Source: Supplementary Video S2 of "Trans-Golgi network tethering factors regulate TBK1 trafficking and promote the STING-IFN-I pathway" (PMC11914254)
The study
The authors ask how the soluble kinase TBK1, which acts downstream of the innate immune adaptor STING, moves between compartments inside cells, and whether proteins that capture vesicles at the trans-Golgi network, such as TBC1D23, play a part. They use cultured cells, mice, fractionation and imaging.

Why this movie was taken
It is part of the description of where TBK1 sits in living cells. COS7 cells (monkey kidney line) were co-transfected for 24 h with three overexpressed fusion proteins: BFP-FYVE (blue, label for early endosomes), EGFP-TBK1 (green) and TBC1D23-mCherry (red, a trans-Golgi network tethering factor). No STING agonist or other treatment is mentioned for this movie. Single merged three-colour panel, a close-up from live imaging on an Olympus SpinSR10 spinning disk confocal microscope. There is a white scale bar without a printed length; the frame interval and total duration are not stated, and no clock is shown.

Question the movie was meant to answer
In living cells, where are TBK1 and TBC1D23 relative to each other and to FYVE-labelled structures, and how do their positions change over time?

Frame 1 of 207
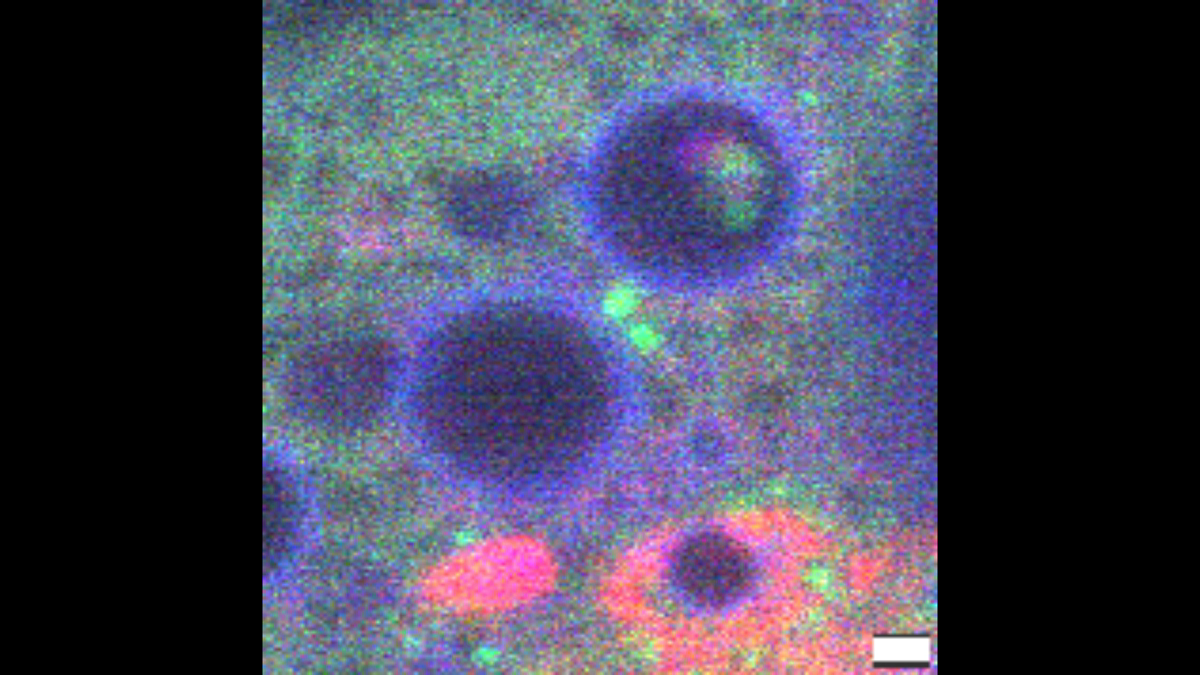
This COS7 cell lets us watch three stations on the route between endosomes and the Golgi. BFP-FYVE binds PI3P, the lipid that marks early endosomes. TBC1D23 is known from other work to be held at the trans-Golgi by golgins, where it captures vesicles arriving from endosomes (PMC7274447, PMC11093223). TBK1 is a soluble kinase with no membrane anchor, and in unstimulated cells it is usually spread through the cytosol (PMC10511044), so to concentrate on an organelle it must bind something there or ride on a vesicle. The movie asks whether TBK1 moves between these places without a STING agonist.

At the start, most TBK1 is cytosolic, but some is gathered into puncta. Two bright ones sit in the cleft between two large, FYVE-rimmed vacuoles, and fainter ones lie beside or within the TBC1D23 territory. TBC1D23 fills a compact body and a broader patch wrapped around a smaller vacuole. That vacuole has its own sharp FYVE rim, so it is another endosome, and TBC1D23 begins just outside its membrane; a tethering factor clustered against an endosome would look like this, though overexpression could drive it. The endosomes are greatly enlarged, probably because excess FYVE domain disturbs PI3P-dependent traffic. One holds material with all three labels, which could be internalised cytoplasm or cytoplasm indenting the vacuole. A single frame shows proximity; it cannot show whether TBK1 puncta are docked, bound or passing by.

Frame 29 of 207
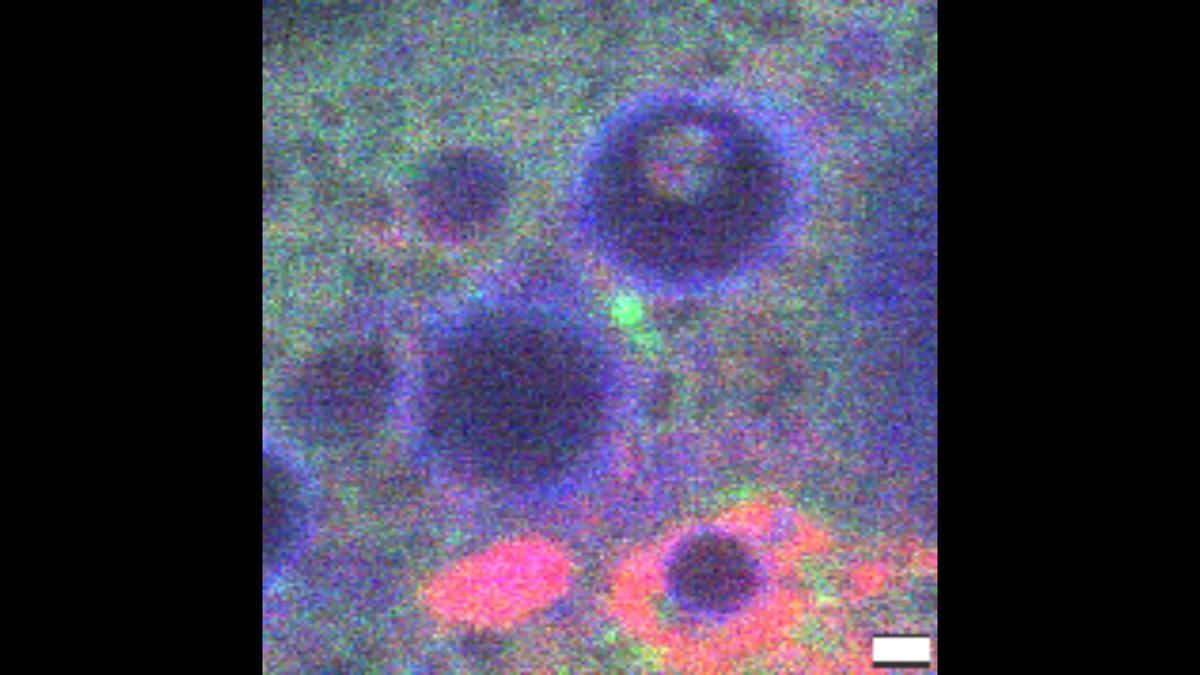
Two TBK1 populations behave differently. The two puncta between the enlarged endosomes behave as if held there: they part slightly, draw together again and never leave the cleft. They may be attached to the FYVE-positive membranes or simply trapped in the narrow gap. By the end the lower one has faded to a faint tail while its neighbour stays bright, so general bleaching is an unlikely cause; it has either lost TBK1 or slipped out of the focal plane.

Another TBK1 punctum travels. It starts beneath the compact TBC1D23 body and moves steadily along its underside toward the perivacuolar TBC1D23 patch, covering about 0.6 of the upper endosome's diameter, and ends just short of a TBK1 spot already standing at that patch's lower border. So persistent a course fits transport along a track better than free diffusion. It started away from the cleft, and it has not entered the patch.

Inside the upper endosome, the three-label material moves from the wall across the lumen and takes on a ring outline. This favours an internalised, membrane-bound vesicle enclosing cytoplasm, although a connection outside the focal plane remains possible.

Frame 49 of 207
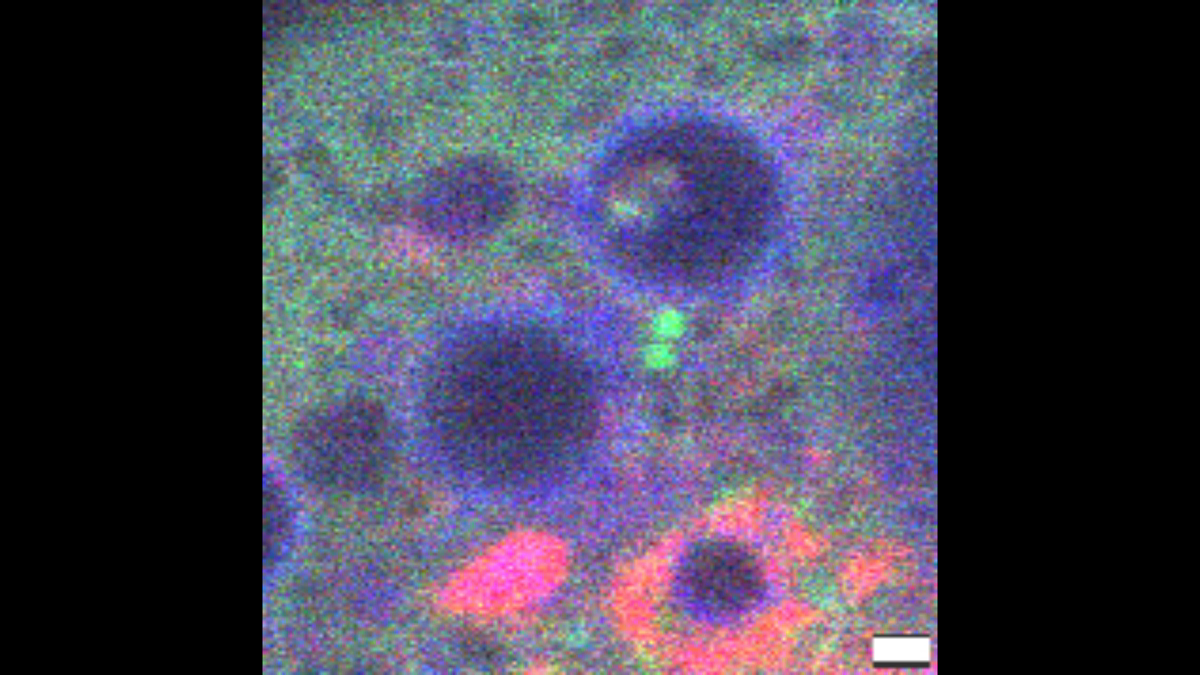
The two TBK1 puncta now look physically linked. They swing round each other from a slanted pair to an upright one and then tilt slightly the other way, staying in contact or nearly so while moving together out of the narrowest part of the cleft, along the underside of the upper endosome. That weakens simple trapping and fits two vesicles or protein clusters tethered to each other, perhaps loosely to that endosome. The rocking looks more like constrained diffusion than motor-driven transport.

The lower punctum, which had faded, is again nearly as bright as its partner, so its earlier dimming was probably a move out of focus, not loss of TBK1. Neither shows obvious TBC1D23, and both remain well short of the TBC1D23 patch.

The travelling TBK1 punctum between the two TBC1D23 compartments comes no closer to the patch: it dims, then appears to back away toward the compact body. If this is one vesicle, it changes direction, as cargo on a microtubule often does; losing and regaining focus makes its identity through this stretch less certain.

The material inside the upper endosome tumbles to one side and changes from round to elongated and crescent-shaped, as expected of a mobile, deformable intraluminal body.

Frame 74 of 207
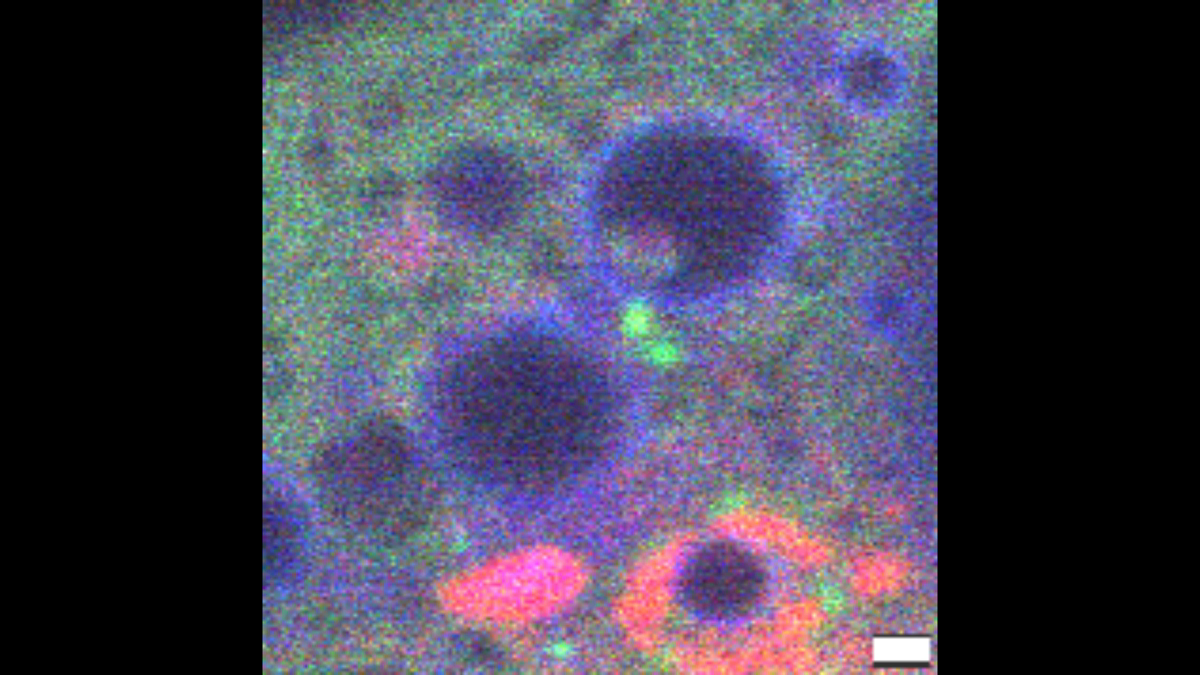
The paired TBK1 puncta stay linked and pivot about one end. The upper punctum swings back toward the cleft and sits near the upper endosome's rim, while the lower one hardly moves, so this is rotation about an anchor point more than a journey by the pair. That argues against steady motor-driven transport and fits a loose attachment near these FYVE-positive membranes. Contact alone does not show which membrane holds them.

A second TBK1 population lies close to TBC1D23. Small puncta persist at the upper edge of the perivacuolar patch and in a gap within it. Below them a bright TBK1 punctum shuttles between the underside of the compact body and the patch: it moves toward the body, is seen briefly beside the patch's lower border, and is then back nearer the body, though that brief appearance could be a second punctum. So some TBK1 here is mobile over much longer distances than the tethered pair, without entering the patch.

The upper endosome's internal body rounds up, drops and settles against the wall facing the TBK1 pair. No exchange across that wall is visible. A smaller FYVE-rimmed endosome also comes into view, so endosomes themselves are mobile here.

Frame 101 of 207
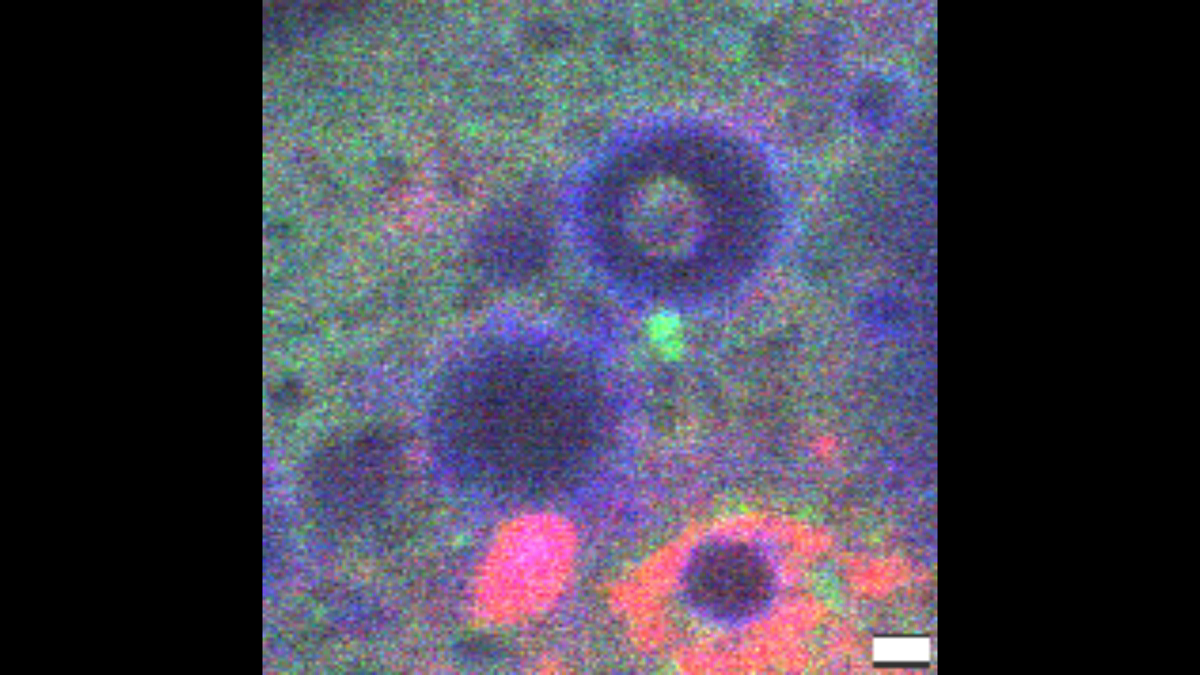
A TBK1 punctum travels into the TBC1D23 patch. It starts beneath the foot of the compact TBC1D23 body, moves along the space between the two TBC1D23 compartments to the perivacuolar patch, crosses its lower border into strong TBC1D23 signal, and ends against the FYVE-rimmed endosome that the patch surrounds. It then becomes faint. The path spans about 0.85 of the upper endosome's diameter in one direction, so transport along a track is more likely than diffusion; one long step on the way leaves a small chance that two puncta are involved. This is what capture would look like, but passage through the patch or focus loss would also end this way. It comes from beside the compact body, not visibly from an endosome.

The tethered TBK1 pair draws closer until the two nearly overlap, still without clear TBC1D23, by tighter clustering, fusion or rotation. It slides along the outside of the upper endosome, so any attachment is mobile. The endosome's internal body leaves the nearby wall and ends as a ring surrounded by lumen, which strengthens the intraluminal-vesicle reading; the pair does not follow it.

The compact TBC1D23 body swings toward upright until its tip reaches the lower endosome's edge. It carries FYVE signal that the patch lacks away from its endosome's rim, so bleed-through alone is an unlikely cause and a mixed Golgi–endosomal compartment is possible.

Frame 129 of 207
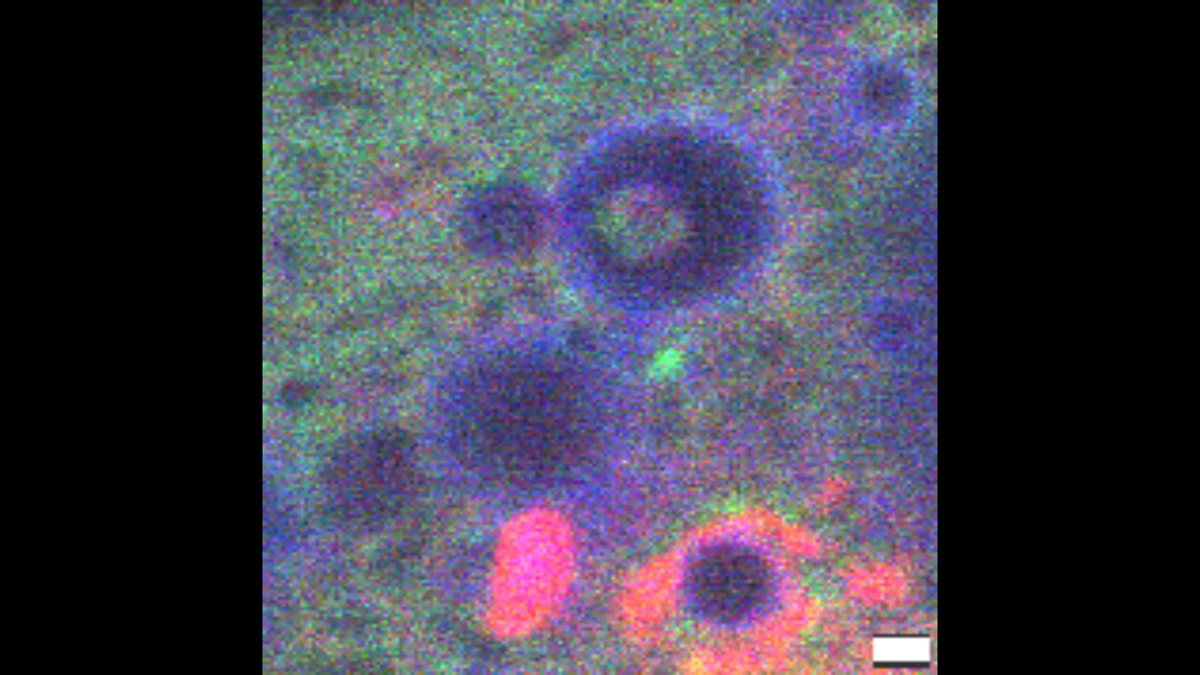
The TBK1 pair gives way to a single smaller, dimmer punctum. Its two lobes first separate again on a slant, so the earlier near-overlap was probably rotation, not fusion; then, about midway, they become one compact spot. True fusion should roughly conserve TBK1 signal, but about a third of the pair's TBK1 signal is gone, so one partner more likely left the focal plane or lost its TBK1. The remaining punctum sits slightly off the upper endosome's rim, so any attachment there is loose, and it still shows no clear TBC1D23 or approach to the TBC1D23 patch.

A second, fainter TBK1 punctum appears well before the midpoint on the opposite side of that endosome, between its FYVE rim and a small neighbouring vacuole. It first stays in that gap and later slips down along the rim to the endosome's lower shoulder. The small vacuole has no FYVE rim of its own, so it is a different kind of compartment; it ends pressed against the endosome without visible fusion.

The perivacuolar TBC1D23 patch thins and its side arm shortens, from remodelling or a focus shift, while TBK1 still lines its upper edge. A small TBC1D23-positive structure drifts toward this patch but does not visibly merge.

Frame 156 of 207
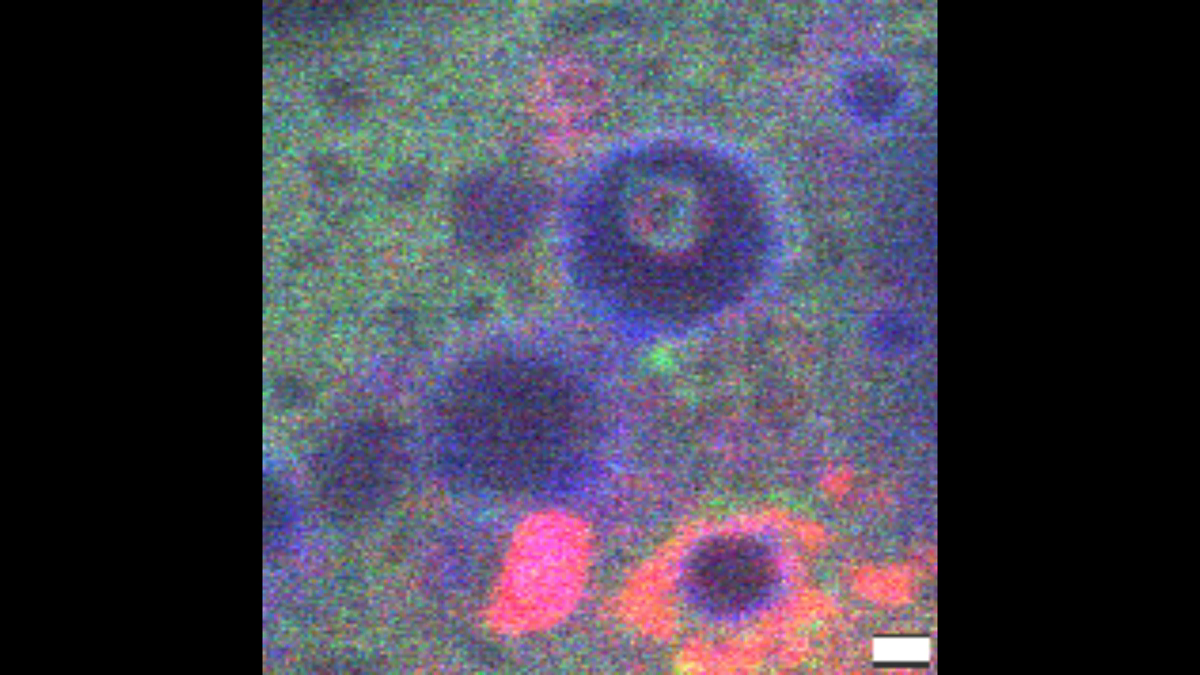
The remaining TBK1 punctum comes up close to the upper endosome but does not appear to pass into it. Early on it is compact and bright and closes most of the small gap; by mid-interval it is near or touching the FYVE-positive rim, stays there as the endosome sinks slightly, then fades. Loose docking fits, and so does chance contact; the fading could be TBK1 release or focal drift. It gains no clear TBC1D23. The fainter TBK1 punctum on the opposite shoulder stays beside the rim for the first part of the interval and then disappears.

The weak TBC1D23-positive structure that lay beside the small vacuole, far from the main patch, moves over that vacuole to the upper endosome's shoulder and ends as a ring with a short tail, probably a small vacuole or tubulated carrier. So TBC1D23 is not confined to stationary membrane. The structure also carries some FYVE signal but no distinct TBK1 punctum. The small FYVE-negative vacuole separates from the upper endosome, so their contact did not end in fusion.

The compact TBC1D23 body tilts and its foot tapers. FYVE is weaker there than in its main part, which favours distinct membrane domains over uniform bleed-through. TBK1 still borders the perivacuolar patch, with no delivery seen.

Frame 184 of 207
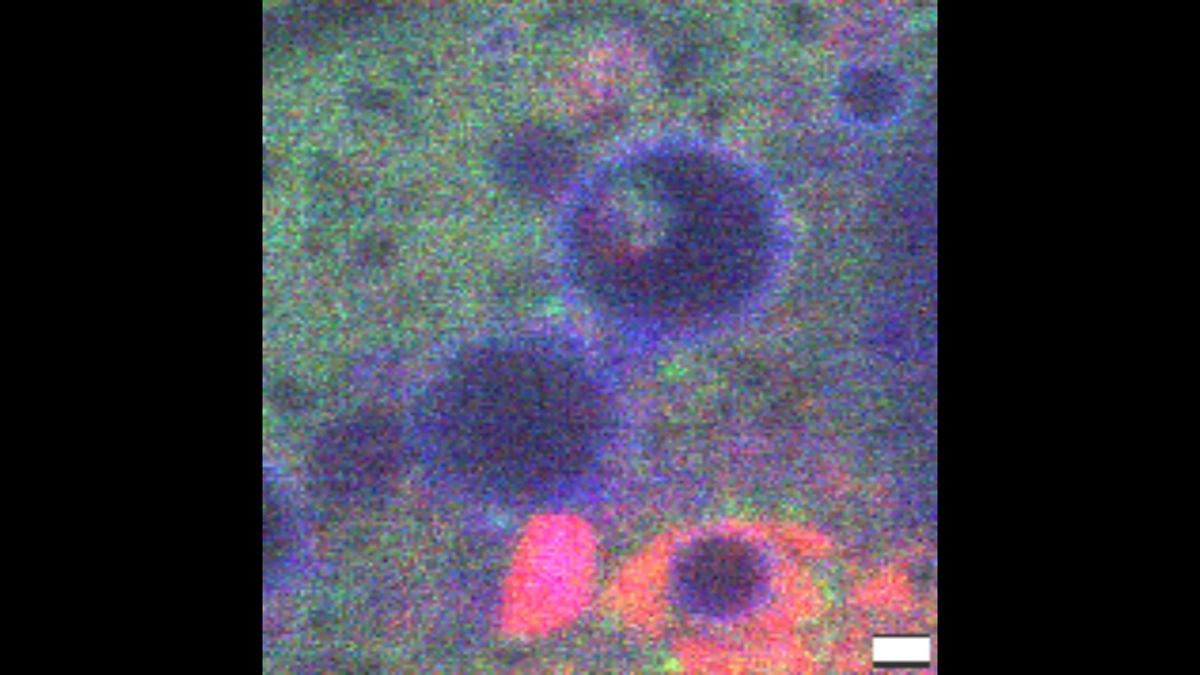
The TBK1 punctum stays beneath the upper endosome, apparently held close by without being absorbed into it. It dims, brightens sharply near mid-interval and fades again while hardly moving. That recovery means the fading I noted last time need not have been TBK1 release; drift through the focal plane is simpler, though the final dimming remains ambiguous. It still lacks clear TBC1D23 and makes no approach to the TBC1D23 patch.

Late on, a fainter TBK1 punctum appears beside that endosome's opposite flank and seems to move down toward its lower neighbour, much as one did earlier. TBK1 may repeatedly skirt these membranes, but the identity of so faint a spot is uncertain.

The ring-shaped TBC1D23 structure draws in its tail and lifts slightly off the endosome's shoulder, yet stays close above it and becomes rounder and more solid. It still carries some FYVE signal and no TBK1 punctum, so a TBC1D23 membrane can sit beside an endosome without collecting visible TBK1 or fusing. The endosome's internal body roams the lumen, then loses its ring outline near the wall, probably by tilting or changing focus. TBK1 still borders and dots the perivacuolar TBC1D23 patch, consistent with local retention but not showing arrival from endosomes.

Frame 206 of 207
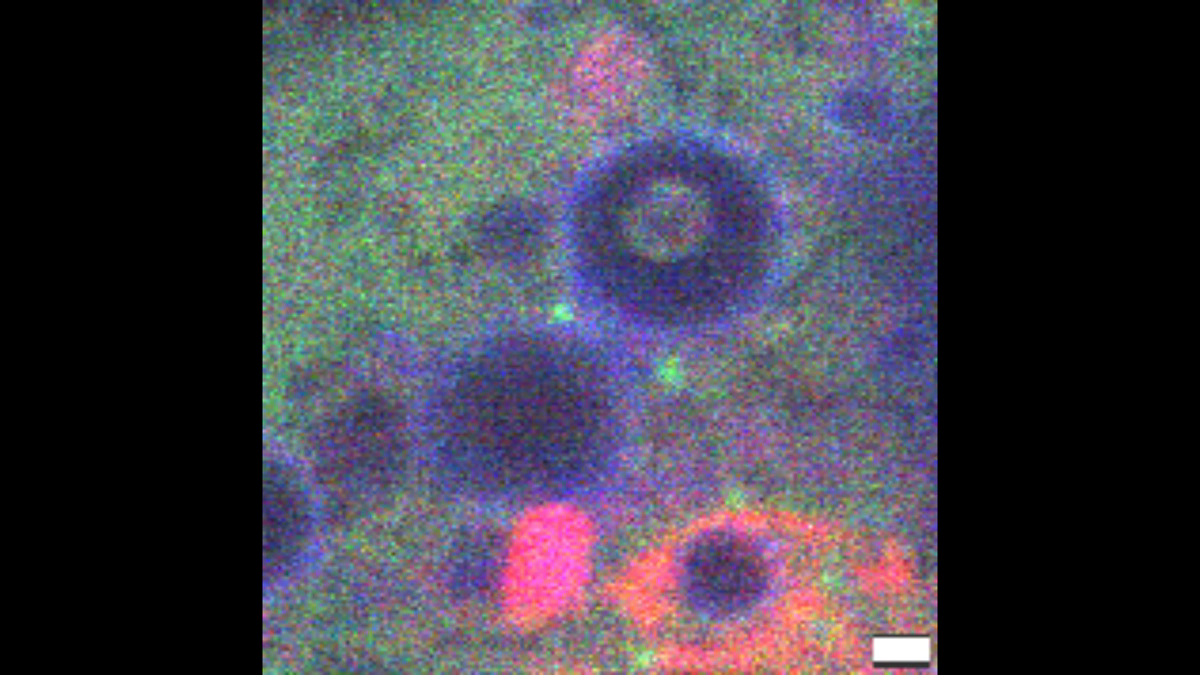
TBK1 is now held in two places at the junction of the enlarged endosomes. The faint punctum noted last time is real: it stays where the two FYVE-positive rims nearly meet, then sharpens and brightens. The punctum beneath the upper endosome brightens again while barely moving, so its last dimming was not lasting TBK1 loss; refocusing or renewed recruitment would both fit. Neither shows clear TBC1D23. TBK1 also becomes distinct again on the upper edge of the perivacuolar TBC1D23 patch, where puncta sat earlier, so this is probably a standing site that refocused or refilled; none is seen travelling there.

The upper endosome's internal body regains its ring outline and ends clear of the surrounding wall, again favouring an enclosed vesicle. A small FYVE-negative vacuole slides down that endosome's flank without fusing.

By the end, the movie supports TBK1 lingering beside endosomes and within or beside TBC1D23 membrane without added agonist, with one earlier run of a TBK1 punctum into the TBC1D23 patch. It does not show a punctum leaving an endosome for TBC1D23 membrane, and overexpression may distort both compartments.

